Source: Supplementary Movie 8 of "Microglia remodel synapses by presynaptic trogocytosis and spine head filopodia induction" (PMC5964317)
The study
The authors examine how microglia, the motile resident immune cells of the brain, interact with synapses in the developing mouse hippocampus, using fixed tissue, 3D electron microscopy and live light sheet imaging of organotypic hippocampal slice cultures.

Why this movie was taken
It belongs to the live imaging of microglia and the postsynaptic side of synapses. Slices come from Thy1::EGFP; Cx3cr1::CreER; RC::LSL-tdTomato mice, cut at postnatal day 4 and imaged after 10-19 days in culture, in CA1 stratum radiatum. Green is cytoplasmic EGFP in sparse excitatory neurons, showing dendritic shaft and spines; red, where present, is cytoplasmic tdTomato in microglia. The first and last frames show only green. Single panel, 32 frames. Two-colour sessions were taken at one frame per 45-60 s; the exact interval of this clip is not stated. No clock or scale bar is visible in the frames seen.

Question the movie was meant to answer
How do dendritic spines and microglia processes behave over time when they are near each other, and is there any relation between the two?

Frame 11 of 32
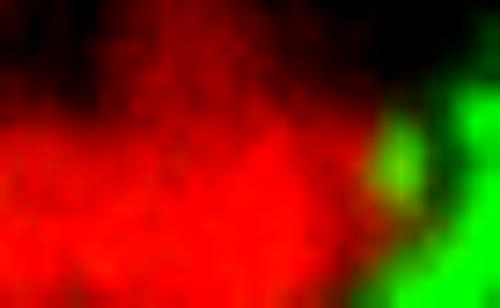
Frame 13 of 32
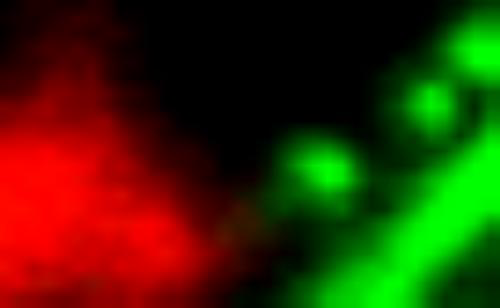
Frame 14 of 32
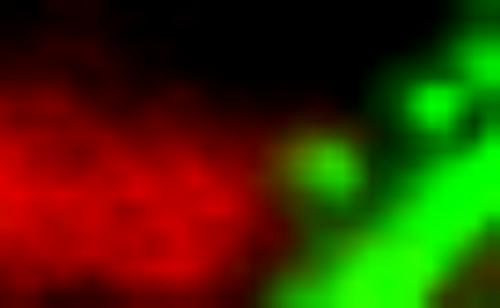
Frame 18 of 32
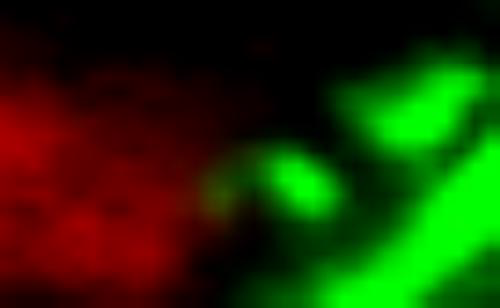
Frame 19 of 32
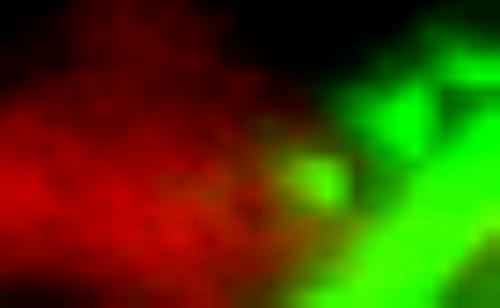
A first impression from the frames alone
A distinct spine-head filopodium appears during contact and ends at the microglial edge. tdTomato spreads back over the head in frames 14-15. By frame 16 a thin EGFP extension leaves the microglia-facing side and ends in a small patch inside the tdTomato edge, still present in frame 18. The order in time and the direction both fit local induction of a postsynaptic protrusion by contact, not removal of the spine. Developing-cortex work cited in the notes (PMC5007295) describes dendritic filopodia after microglial contact. Here the protrusion comes from an existing spine head, which would mean an established synaptic partner is remodelled. One event cannot establish cause, and blur prevents proof of membrane touch.

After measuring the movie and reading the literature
Spine head sprouts filopodium beside touching microglia
One mushroom-shaped synaptic spine puts out a thin finger toward a neighbouring microglial process; this is real, but it is the event the source paper itself shows in Figure 6e, and this one clip cannot show that the microglia caused it.

Dendritic spines carry most excitatory synapses, and the question is whether a visiting microglial process removes a spine or changes it. The first reader saw a thin green projection leave a spine head and end at the microglial edge in frames 16-18.

First, what cannot be shown. This is one event on one spine. Causation needs many contacted and uncontacted spines, depletion, or membrane labels, none available here. The timing test I could run, red overlap against protrusion length up to three frames later, found no significant link (p 0.44), but even a perfect synthetic case reached only p 0.125, so it settles nothing.

The projection itself is real. It leaves the microglia-facing side of the head in frames 16-18 and is an unmistakable long filopodium in frames 22-24. Radial excess is 3-15 px in frames 1-11, 53-60 px in frames 16-18, and 137-165 px in frames 22-24, then a stub. In all three frames the patch is at least as green as red, while pure microglial signal carries at most about 3% green, so bleed-through cannot make it.

The stated order is too neat. Red overlapped the head in frames 6, 10 and 11 as well as 14-17 and 19. A faint nub may exist in frames 12-13, though image jumps up to 50 px make that uncertain. The filopodium is longest after red has nearly left the field. The head stays attached and is larger afterwards, so removal is not seen.

Association with microglia rests on the paper's population data: 13 of 31 contacted spines against 7% of 28 non-contacted, a direction bias, and length peaking just after contact. Against reading this event as induced, uncontacted spines sometimes do the same, the neighbouring spine also extends in frames 18-21, and contact is scored in projection. The authors concede that pulling and growth cannot be separated. My searches for length following the microglial edge in Movies 8 and 7 gave no significant relation. Movie 7 shows a shaft filopodium, not a repeat.

Nothing is new. The title states it, the text cites this movie, and Fig. 6e appears to be this clip rotated, with arrowheads on the same patch. Remodelling of established synapses is shown with electron microscopy and drawn in the model figure. Earlier work shows contact-induced filopodia from cortical dendrites; later work shows spine-head filopodia after photodamage that draws in microglia.

Verdict: a sound sighting that rediscovers the paper's headline; cause and mechanism stay untested.

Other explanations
1. Bleed-through: excluded in 3 of 3 frames, and the filopodium persists almost without red in frames 21-24. <0.02.
2. Drift or projection placing another green structure beside the head: jumps exist and may explain the frame 12-13 nub; continuity with the head in 16-18 and 22-25 argues against. 0.03.
3. Spontaneous or activity-driven protrusion near a microglial process by chance: 7% of non-contacted spines make them; such protrusions are described without microglia; the neighbouring spine also extends a projection in frames 18-21, though it too lies near red at that time; my timing test was negative. Cannot be excluded; 0.35 for this event.
4. Mechanical pulling (one form of microglial causation, not exclusive of the main explanation): greatest length comes as red withdraws, with the tip facing it in frames 22-24. Against: length versus red edge in frames 16-24 rho -0.31, p 0.42, n = 9; Movie 7 corridor green versus red rho 0.10, p 0.52. Authors leave it open. 0.15.
5. Spine removal or engulfment: not seen; head attached and larger in frames 25-32 than in frames 1-8. <0.02.

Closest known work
PMC5964317 (opened), the source: same event, same reading, with statistics; nothing is left as new. PMC5007295 (opened): microglial contact precedes filopodia from dendrites in P8-10 cortex in vivo, median latency 3 min; differs in dendritic origin. PMC7470825 (opened): photodamage prolongs microglial contact and raises spine-head filopodia in adult cortex; its abstract says depletion showed spine turnover and presynaptic filopodia to be microglia-dependent, without naming spine-head filopodia. PMC4840984 and PMC3656002 (search abstracts only): spine head protrusions after network perturbation or chemical LTP.

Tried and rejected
Bleed-through as cause of the patch: rejected. Length tracking the red edge in Movie 8: rho -0.31, p 0.42, n = 9, no support. Green in the corridor against mean red in Movie 7: rho 0.10, p 0.52, no support; the measure does register the visible filopodium in frames 8 and 15. Red overlap versus later protrusion, lags 0-3: max r 0.21, p 0.44; r was -0.18 at lag 0 and highest (0.55) at an unplanned lag of 7 frames; the synthetic control reached only p 0.125, so the null is uninformative. Neighbour-spine reach as an internal control: failed, contaminated by the main head (values stuck at the window edge, 290), not used. Leftmost-pixel length leaked into the shaft in frame 9; replaced.

